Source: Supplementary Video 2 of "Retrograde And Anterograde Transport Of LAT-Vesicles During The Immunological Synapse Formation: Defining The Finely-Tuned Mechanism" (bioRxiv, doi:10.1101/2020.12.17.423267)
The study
The authors examine how LAT, a transmembrane signalling adaptor found at the plasma membrane and in intracellular vesicles of T cells, is trafficked when an immune synapse forms, and what part several trafficking proteins play. One of these is VAMP7, a vesicular SNARE.

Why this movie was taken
To image LAT and VAMP7 together at the activation site. A live Jurkat cell (human T cell line) co-transfected with LAT-mCherry and VAMP7-GFP sits on glass coated with activating anti-CD3ε and anti-CD28 antibodies, which stands in for the synapse. Imaging is by TIRF, which shows only fluorescence close to the coverslip, at 37 °C. Panels as labelled in the frames: left VAMP7-GFP (green), middle LAT-mCherry (red), right merge (overlap yellow); the written caption gives the first two in the opposite order. One image every 5 s; the printed clock (min:s) runs from 00:00 to 10:00. Scale bar 5 µm.

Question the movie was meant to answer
How are LAT and VAMP7 distributed near the activating surface over time, and how do their positions and movements relate to each other?

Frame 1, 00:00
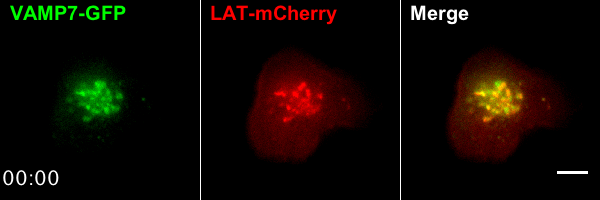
When the T-cell receptor is triggered, kinases phosphorylate LAT, which then gathers the enzymes and adaptors that carry the signal onward. LAT lies both in the plasma membrane and in intracellular vesicles. VAMP7 is a SNARE on late endosomal and other secretory vesicles, where it pairs with partner SNAREs on a target membrane to drive fusion. In T cells, the centrosome usually moves toward the synapse, bringing endosomes and Golgi with it. Here anti-CD3ε and anti-CD28 replace the antigen-presenting cell, and the experiment asks whether LAT and VAMP7 share compartments near that surface and move together.

This Jurkat cell has already attached and spread unevenly, so the clock's zero is probably not first contact. LAT shows both pools: a smooth layer across the footprint, weaker under the extension, consistent with plasma membrane, and bright puncta clustered in one region. VAMP7 is mostly confined to that same cluster, with little signal elsewhere, as expected of a mainly vesicular protein. Many puncta carry both proteins, including an outlying one in the cell's extension, but their proportions vary, suggesting a mixed set of compartments. The cluster probably holds endosomes and Golgi-side vesicles gathered around a polarised centrosome; none of these is labelled, but in T cells a golgin tethers LAT- and VAMP7-bearing vesicles to the Golgi [PMC6599081]. In packed areas, overlap could also be neighbouring vesicles, and being near the glass does not show fusion.

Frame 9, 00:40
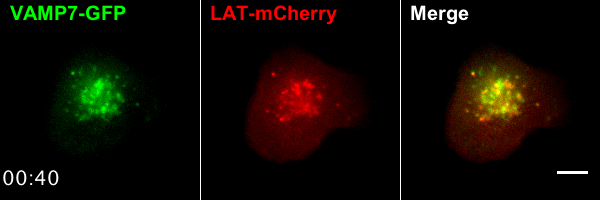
The vesicle cluster holds its place while its individual compartments keep shifting, as expected if the pool stays anchored, probably near the centrosome, while microtubule motors move vesicles in and out. The cell's footprint and the smooth plasma-membrane LAT barely change.

The clearest event lies outside the cluster, toward the cell edge: by 00:30 a bright vesicle carries both LAT and VAMP7, and between 00:35 and 00:40 both signals shift together by roughly half a micrometre. Shared movement of an isolated spot is stronger evidence for one compartment than overlap in the crowded cluster. Faint VAMP7 spots with little LAT were already there by 00:20, so this vesicle may have brightened by moving closer to the glass in the TIRF field, or a LAT-bearing vesicle may have arrived. It is still there at 00:40, so no fusion is evident.

Other small spots around the cluster show VAMP7 with little LAT, which supports a mixed population. A double-positive spot in the extension now lies about 1 µm closer to the cluster, if it is the same vesicle, and has been nearly still since 00:15.

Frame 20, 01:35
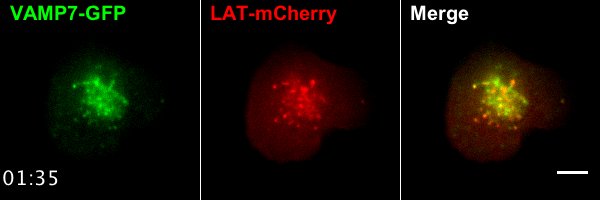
The vesicle cluster is pushing out short-lived extensions. From 00:50 to 01:15 a LAT-rich, mostly rod-like compartment with weaker VAMP7 stands at the rim beside the extension, shifting back and forth, and it rejoins the rim by 01:20. By 01:35 thin VAMP7-positive strands with LAT puncta on them project from that side and toward a bright peripheral vesicle carrying both proteins. These may be membrane tubules or rows of vesicles on a microtubule; in activated Jurkat cells VAMP7 vesicles switch between round and tubular forms as they follow microtubules [PMC5964120].

The peripheral vesicle moves about 1.3 µm inward between 01:15 and 01:35, mostly in the first 10 s. Its two signals do not stay matched: VAMP7 is missing at 01:20 while LAT is bright, and both nearly vanish at 01:30. Bobbing in the TIRF field could explain the second gap, but the first needs separate vesicles or exposures taken moments apart. Dynein is possible for the inward steps.

A second double-positive vesicle, near the tip of the extension, slides about 1.5 µm with both signals together. LAT-rich puncta on the rim toward the broad lobe keep the pool mixed. The earlier bright vesicle left its site by 00:50; movement, loss from the TIRF field and fusion all remain possible. The footprint has spread by about 6%, with plasma-membrane LAT only slightly dimmer.

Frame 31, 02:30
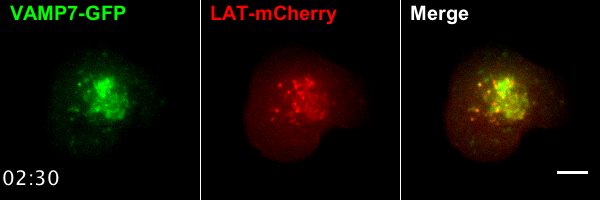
The cluster's outward extensions prove short-lived. The one reaching toward the peripheral LAT- and VAMP7-positive vesicle is no longer visible as a continuous strand by 01:45, yet the vesicle stays outside. It drifts outward by about 0.8 µm until 02:00, then advances about 1.6 µm inward by 02:30, nearly all of it after 02:20, with both signals together. That back-and-forth weakens a reading of steady dynein-driven retrieval; opposing motors or loose tethering fit better.

Beside the other extension, a VAMP7 spot stands just off the cluster from 01:40 to 02:15. LAT coincides with it at 01:40–01:45 and again at 02:10–02:15, but from 01:50 to 02:05 the VAMP7 spot carries none, and at 01:50 a LAT-rich spot lies about 1.3 µm beyond it. This is therefore not one stable shared carrier: LAT-rich and VAMP7-rich vesicles may meet and part here, or a shared compartment may sort them. Another VAMP7 spot with little LAT also appears briefly beyond the cluster.

By 02:30, VAMP7 is concentrated in one part of the cluster. LAT puncta lie in that part too but do not brighten to match, so local packing of VAMP7-rich membrane is likelier than the whole patch moving closer to the glass. Plasma-membrane LAT is somewhat dimmer than at the start, perhaps from bleaching, although the footprint is now about 8% larger.

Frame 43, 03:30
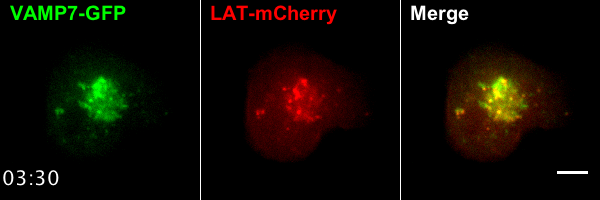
The peripheral vesicle carrying LAT and VAMP7 appears to return to the cluster after one more reversal. It steps about 1.1 µm back outward at 02:35, still double-positive. By 02:40 it is gone from there, and a second double-positive spot sits beside one already resident on the rim. If that is the same vesicle, it covered about 2.4 µm in 5 s, which suits dynein. The pair looks like one elongated spot by 02:50 and a single one by 02:55, although docking side by side would look the same as merging. A short VAMP7-rich strand projects from there at 03:00 and persists, changing shape, to 03:30.

Meanwhile, a small group of puncta carrying both proteins becomes clear near the broad lobe's edge by 03:05–03:10 and stays nearby. It may be tethered vesicles, arriving from the scattered puncta on this side or from above. Its persistence gives no sign of fusion. On the rim facing the concave edge, another double-positive spot stays put from 02:40 to 03:15.

The VAMP7-dense part of the cluster stays dense; LAT puncta lie in it but remain weaker in proportion, so the mismatch has eased little. A faint spot beside the extension carries some of both proteins. Plasma-membrane LAT shows no gain.

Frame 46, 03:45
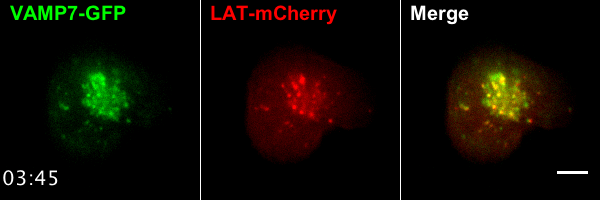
The vesicle pool is reshuffling, and some compartments are becoming distinct from the mass. The VAMP7-rich strand on the rim folds back by 03:40. By 03:45 the dense VAMP7 patch has loosened while its LAT hardly changes, and more puncta in the pool resolve separately in both signals. That difference suits spreading of VAMP7-rich membrane better than the whole patch rising from the glass.

Several LAT-bearing puncta with weaker VAMP7 now lie just outside the cluster, toward the broad lobe. They may be leaving along microtubules, although arrival from above fits too. Near the concave cell edge, a VAMP7 spot with little LAT appears at 03:40. At 03:45 a spot carrying both lies about 2 µm nearer the cluster. If it is the same vesicle, roughly 0.4 µm/s suits motor transport, but the change in LAT argues against that, and a double-positive spot occupied nearly this place until 03:15, so a resident vesicle returning to the TIRF field is at least as likely.

The double-positive group by the lobe's edge separates, partly regroups and shifts up to 1 µm inward, so it is only loosely tethered. Plasma-membrane LAT shows no clear change over these 15 s.

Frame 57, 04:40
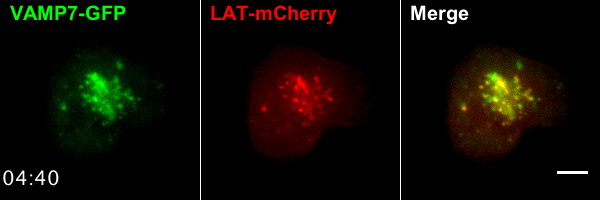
The vesicle pool is exchanging compartments with its surroundings in both directions. The double-positive vesicle near the concave edge stays close to the cluster until 03:55, then runs about 2.2 µm away from it in a single 5 s interval, with LAT and VAMP7 bright together at both ends. At 0.45 µm/s or more, this probably reflects kinesin-driven transport. It then lingers within about a micrometre from 04:00 to 04:15 and is gone by 04:20; fusion, movement and loss from the TIRF field cannot be told apart.

Toward the broad lobe, double-positive puncta reach out from the rim at 04:05 and are drawn in or lost by 04:20. Short projections then form toward the extension. At 04:30 a rim compartment on that side carries both proteins; by 04:35 a VAMP7-rich, LAT-poor compartment lies about 1.8 µm beyond it, and 2.3 µm by 04:40, while the LAT stays behind at the rim. This looks like VAMP7-rich membrane separating from LAT, although arrival from above is possible.

The group by the lobe's edge compacts into one bright double-positive spot and stays nearby, reviving the tethering idea. Merging of its vesicles is possible but unresolved. Plasma-membrane LAT is slowly dimming, about a fifth since the start, perhaps mainly from bleaching.

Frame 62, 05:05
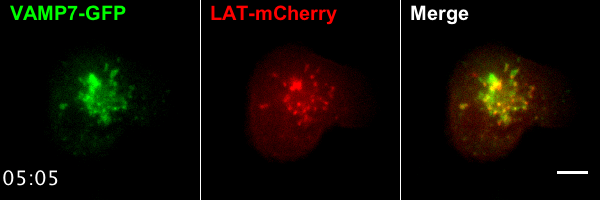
The vesicle pool retrieves the VAMP7-rich, LAT-poor compartment. It steps inward at 04:45, with a thin line carrying both proteins just beyond it, then seems to reach the rim by 04:50, more than 1 µm in 5 s if it is the same one, which suits dynein transport. Its outer end is still poor in LAT at 04:50, but LAT coincides with it by 04:55. The VAMP7-rich end pushes outward past the LAT puncta again by 05:05, so separation at this site is brief and reversible so far.

A short rod carrying both proteins appears beyond the rim at 04:50 and stays within about half a micrometre, probably a tubule or paired vesicles on a microtubule. The double-positive spot by the lobe's edge elongates from 04:50, arguing against complete merging into one round vesicle; it remains nearby, supporting tethering.

LAT and VAMP7 both concentrate in one part of the cluster, but their brightest areas are offset by about 1 µm from 04:50 through 05:05, suggesting adjoining compartments or subdomains. A faint LAT-bearing, VAMP7-poor punctum lies just outside. Plasma-membrane LAT shows no gain.

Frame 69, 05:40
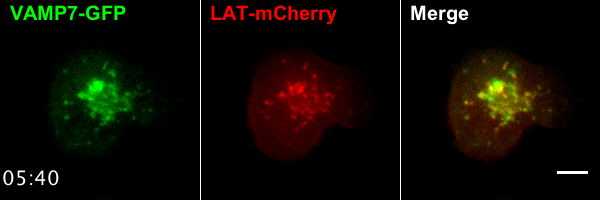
The vesicle pool keeps supplying separate carriers near the cell's edge. A vesicle with both LAT and VAMP7 appears near the cell margin beyond the rod at 05:10. It shifts about 2 µm along the margin in 5 s, then slows and turns inward. That burst suits motor transport along a peripheral microtubule. A spot remains in that area at 05:40, where VAMP7 has faded more than LAT, giving no clear sign of fusion.

The rod nearby shortens and elongates again but hardly travels, so it is probably tethered. Beside it, the VAMP7-rich compartment slides out from the rim and at 05:20 lies about 1.2 µm beyond a LAT punctum. By 05:25 it lies back over that punctum, and from then to 05:40 the two signals coincide just off the rim. LAT and VAMP7 membranes there part and rejoin within seconds, as paired vesicles or flexible subdomains would, so lasting sorting is not shown.

By the broad lobe's edge, a second VAMP7-rich spot with only weak LAT appears at 05:20, about 2 µm from the double-positive one, and persists; splitting or arrival from above could explain it. In the dense patch, the brightest VAMP7 and LAT areas come back to within about half a micrometre by 05:30–05:40, so their offset was transient. Plasma-membrane LAT shows no gain.

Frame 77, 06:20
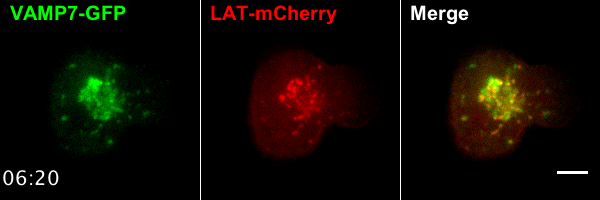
The vesicle pool parts and rejoins its LAT and VAMP7 compartments while drawing in several outliers. At 05:45 the LAT punctum leaves the VAMP7-rich compartment near the rod: a LAT spot now lies about 1.8 µm nearer the margin, at the end of a short VAMP7 rod, while the compartment left behind has almost no LAT. That suits fission of a LAT-bearing carrier. The compartment touches the rim at 05:55, stands clear again at 06:00, then stretches as a VAMP7 strand toward the same LAT spot at 06:05–06:10.

By the lobe's edge, the double-positive compartment that had lingered there since about 03:05 dims at 05:50, links to the rim by a strand at 05:55–06:00 and is drawn in or lost by 06:10. Its long stay was therefore not permanent tethering. The pool's edge facing the extension also recedes by roughly 1.5 µm, consistent with dynein-driven gathering, though vesicles rising out of the TIRF field would look similar.

On the opposite rim, a strand projects at 06:00 and a detached rod carrying LAT and weaker VAMP7 lies beyond it from 06:05, probably a departing tubule or row of vesicles. The VAMP7-rich spot by the lobe's edge barely moves. From about 06:00 plasma-membrane LAT begins to outline part of the broad lobe's margin, without matching VAMP7.

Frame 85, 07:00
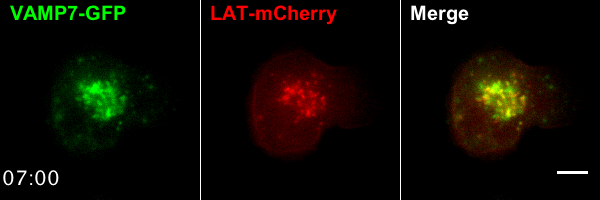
The vesicle pool keeps exchanging carriers with its surroundings, then ends with fewer compartments outside it toward the broad lobe. A strand carrying VAMP7 and some LAT projects about 2 µm toward that lobe at 06:25 and is gone by 06:35. A vesicle carrying both proteins, first seen at 06:20 near the lobe's concave margin, travels about 2.5 µm toward the pool by 06:35, beside another double-positive spot. Both signals stay together throughout, making this a clear case of shared movement; retrieval by dynein is likely.

Where the LAT-bearing rod lay, a double-positive compartment stands clear at 06:45, stays put until 06:55, then both signals are lost by 07:00. Their joint loss supports a single carrier, but fusion, lifting from the glass and rapid transport all remain possible.

The VAMP7-rich spot by the lobe's edge resolves into two by 06:25, one with weak LAT and one without, and regroups by 06:45. Its VAMP7 then dims by about half by 07:00 while its weak LAT stays, so retreat from the TIRF field is unlikely; loss or spreading of the VAMP7-rich partner fits better. Facing the extension, a VAMP7 compartment without LAT moves about 1 µm inward between 06:40 and 06:50 and meets a LAT-bearing one on the rim. LAT still outlines part of the lobe's margin, without an overall gain.

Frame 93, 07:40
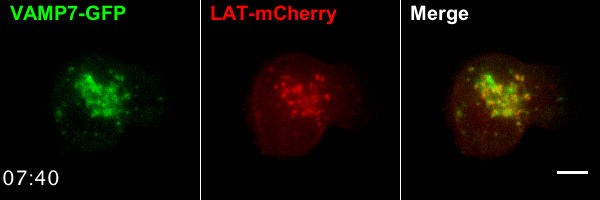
The vesicle pool dispatches another shared carrier, giving one of the clearer cases of joint LAT and VAMP7 movement. A short rod carrying both lies just off the rim, on the side away from the dense VAMP7 patch, at 07:10–07:20. By 07:25 it has moved about 2.3 µm outward into the lobe, still double-positive and elongated along its path. About 0.5 µm/s suits motor transport, probably by kinesin. At 07:30 only a weak spot remains, slightly nearer the pool, so its fate is unresolved.

By the lobe's edge, the spot whose VAMP7 had dimmed brightens again by 07:10 at nearly the same site, and its weak LAT has stayed level throughout. A change in height should have altered both, so a VAMP7-rich vesicle coming and going beside a LAT-bearing one is more likely. A double-positive spot farther along that margin hardly moves from 07:20, suggesting tethering.

The pool itself opens into two arms by 07:35. VAMP7 forms a dense ridge along one while LAT stays more punctate; a pair of spots carrying both proteins lies just beyond the other at 07:40. This probably reflects rearrangement of a mixed population. The plasma-membrane LAT layer has dimmed by roughly 15% since 06:40, too quickly to match the slower earlier fading, so the membrane may have lifted slightly; its outline at the margin remains.

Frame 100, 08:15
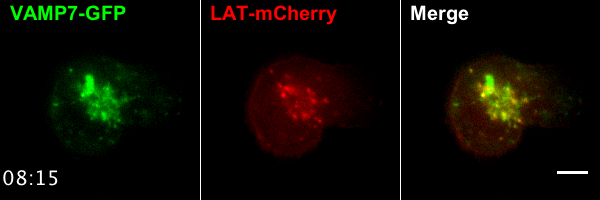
VAMP7 concentrates away from LAT in part of the vesicle pool. The VAMP7 ridge contracts into a compact patch at 07:45, stretches into a bar about 3 µm long by 07:50, and by 08:15 is thicker and brighter at its free end. LAT does not rise to match; some lies under the bar's inner part, but its brightest puncta sit beside it. Over the whole cluster the fine patterns of the two proteins match least well around 08:00. Because the bar persists for about 25 s, it is probably a VAMP7-rich tubule or tightly packed vesicles, although movement closer to the glass could also brighten it.

The other arm projects as a thin VAMP7 strand with LAT-bearing spots nearby, then shortens by 08:10, so it is transient again. A projection toward the extension lasts longer, from 07:45 to 08:15, and a LAT punctum keeps its place along it, so extensions here can carry both proteins. Near the tip of the cell's extension, a small carrier holding both appears at 08:05, barely moves by 08:10 and is gone by 08:15.

The VAMP7-rich compartment by the lobe's edge changes shape, shifts by about 1 µm and dims, which suggests loose rather than firm tethering. LAT outlines the lobe margin more sharply while the interior layer stays dim, so membrane folding or a tighter edge is likelier than an overall gain.

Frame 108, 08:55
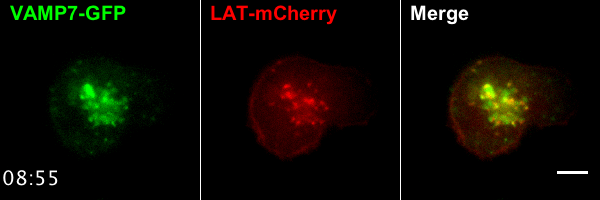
The vesicle pool draws in its outer compartments and packs together again, bringing VAMP7 and LAT back into register where they had diverged. The VAMP7-rich bar shortens by 08:20, stretches again to about 3 µm at 08:25 and 08:35, the second time as a head on a narrow neck, then is a compact patch from 08:40. LAT in that patch rises from 08:30, and by 08:50–08:55 LAT puncta sit at both ends of it, within about a micrometre of its centre. Lasting separation of VAMP7 from LAT is therefore not supported. The shape changes suggest a pliable tubule or vesicle group under opposing motor forces.

At 08:30 thin VAMP7 strands reach toward the extension, but they shorten by 08:35 and are gone by 08:40. Double-positive puncta off the opposite rim are also drawn in or lost by 08:50. This suits dynein-driven retrieval, though lifting from the glass could contribute.

The double-positive spot near the lobe margin keeps roughly its place but dims, consistent with loose tethering. Plasma-membrane LAT now sharpens along the extension's edge too, without matching VAMP7. The footprint has meanwhile drawn in by about 14% from its widest at 02:00, so a retracting, folding edge is more likely than delivery.

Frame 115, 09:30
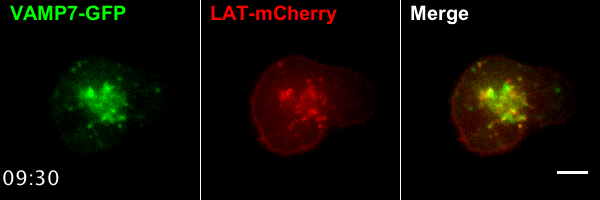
The vesicle pool loosens again and exchanges carriers on several sides. LAT and VAMP7 patterns match well across the cluster up to about 09:15. The compact VAMP7 patch holds until then, and by 09:20 its brightest part shrinks by about half while LAT puncta remain there. This leaves the two proteins more evenly matched and suggests that VAMP7-rich membrane dispersed. A VAMP7 projection facing the extension sharpens by 09:25 and shortens by 09:30, again transient.

On the broad lobe's side, a VAMP7-rich vesicle with weak LAT appears about 1.3 µm off the rim at 09:25 and moves over half a micrometre closer by 09:30. It did not clearly come from the spot seen farther out at 09:20, because a weaker double-positive spot stays at that site. By 09:30 LAT puncta line the gap to the rim. Dynein-driven retrieval is possible, but a strand growing out to meet it is also possible.

In the extension, a VAMP7-rich, LAT-poor spot is nearly still from 09:25, so the outlying carriers remain mixed. LAT now outlines most of the footprint's edge without matching VAMP7, which still favours membrane folding over delivery.

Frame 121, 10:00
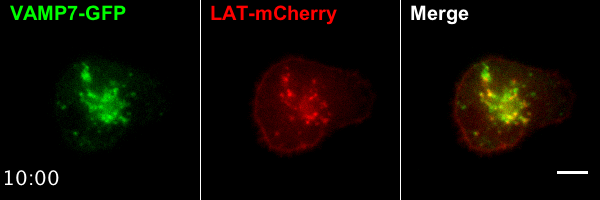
The vesicle pool sends out a large carrier toward the nearest cell margin, its longest sustained extension so far. The VAMP7-rich patch on its rim lengthens at 09:35, falls back by 09:40, then stretches again from 09:45 as a strand. The tip advances about 3 µm by 10:00, and only then does the bright outer portion appear separated from the pool. Roughly 0.2 µm/s is compatible with kinesin pulling out a tubule or vesicle row against drag. LAT travels along as discrete puncta while VAMP7 is more continuous, suggesting subdomains or closely spaced vesicles. A thin link could remain.

On the broad lobe's side, the double-positive vesicle creeps to the rim by about 09:45, favouring retrieval.

Plasma-membrane LAT in the broad lobe is about a sixth brighter than at 08:40, which bleaching cannot explain; the membrane may have settled closer to the glass, or LAT may have redistributed as the footprint shrank. Its edge becomes finely spiky, probably membrane protrusions or retraction fibres. Across the movie, LAT and VAMP7 share many moving compartments near the activating surface in varying proportions, and some part and rejoin within seconds, but 5 s sampling shows no clear fusion.

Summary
T-cell receptor signalling relies on LAT, which this Jurkat cell holds in two pools: a plasma-membrane layer and intracellular compartments. VAMP7, a vesicular SNARE, is mainly in the latter. At 00:00 the cell has already spread, and a cluster of compartments carrying both proteins lies near the activating surface. The cluster keeps roughly its place for ten minutes, probably around the unlabelled centrosome, while its contents are continually exchanged. One double-positive vesicle moves back and forth outside it and probably reaches the rim by 02:40. Others run outward at 03:55–04:00 and 07:20–07:25 at nearly 0.5 µm/s, or inward at 06:20–06:35, suiting microtubule motors. VAMP7-rich membrane separates from LAT and then realigns, as at 04:35–04:55 and 08:00–08:55. The longest strand extends about 3 µm from 09:45 to 10:00.

Plasma-membrane LAT is not constant. Its interior layer dims by about a third until 08:00, then partly recovers, so bleaching is not the only cause. LAT begins to outline the margin near 06:00 and outlines most of it by 09:30. The footprint grows by about 8% to 02:00, then shrinks to about 6% below its starting size.

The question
The movie answers this partly. Both proteins share the central cluster in every frame, and only LAT forms a clear plasma-membrane layer. Within the cluster their fine patterns match well (correlation about 0.5–0.8) and the match vanishes if one is shifted by about 1.3 µm, so overlap is more than a shared region, though neighbouring vesicles can still mimic it. Overlap is incomplete: VAMP7-rich and LAT-rich compartments lie side by side (04:40, 08:15), and some spots gain or lose one protein within 5 s (01:50, 05:45). Joint movement is best supported at 03:55–04:00, 06:20–06:35 and 07:20–07:25, although sampling every 5 s leaves identities uncertain. No fusion is established, and one unperturbed cell cannot show that VAMP7 is needed to deliver LAT, or that activation caused this arrangement. In other work, VAMP7 vesicles in activated Jurkat cells move on microtubules, and LAT separates from VAMP7 as some touch down at the synapse [PMC5964120].

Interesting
First, VAMP7-rich membrane repeatedly extends, retracts and changes its match with LAT (04:30–06:05, 07:40–08:55, 09:35–10:00). This could be transient sorting within tubules, or vesicles that meet and part. I am fairly sure of the changes, but unsure of the sorting. Faster super-resolution imaging, with nocodazole or dynein inhibition, would test it.

Second, some spots near the lobe's edge linger for minutes before being drawn in or lost (03:05–06:10), and one loses about half its VAMP7 and regains it while its weak LAT stays level (06:50–07:10). That argues against simple movement in depth and suggests paired vesicles. Confidence is moderate for lingering and low for tethering. Simultaneous two-colour variable-angle TIRF with a pH-sensitive VAMP7 reporter would separate height, exchange and fusion.

Third, LAT outlines an increasingly spiky, retracting edge (06:00–10:00) without matching VAMP7. No such outline develops in the study's two companion cells, with GMAP210 or Rab6, so it may be particular to this cell. It could be membrane folding, retraction fibres or lateral redistribution of LAT. I am fairly sure of the change, not its cause. A general membrane dye, an actin marker and phospho-LAT staining would distinguish shape from LAT enrichment and signalling.

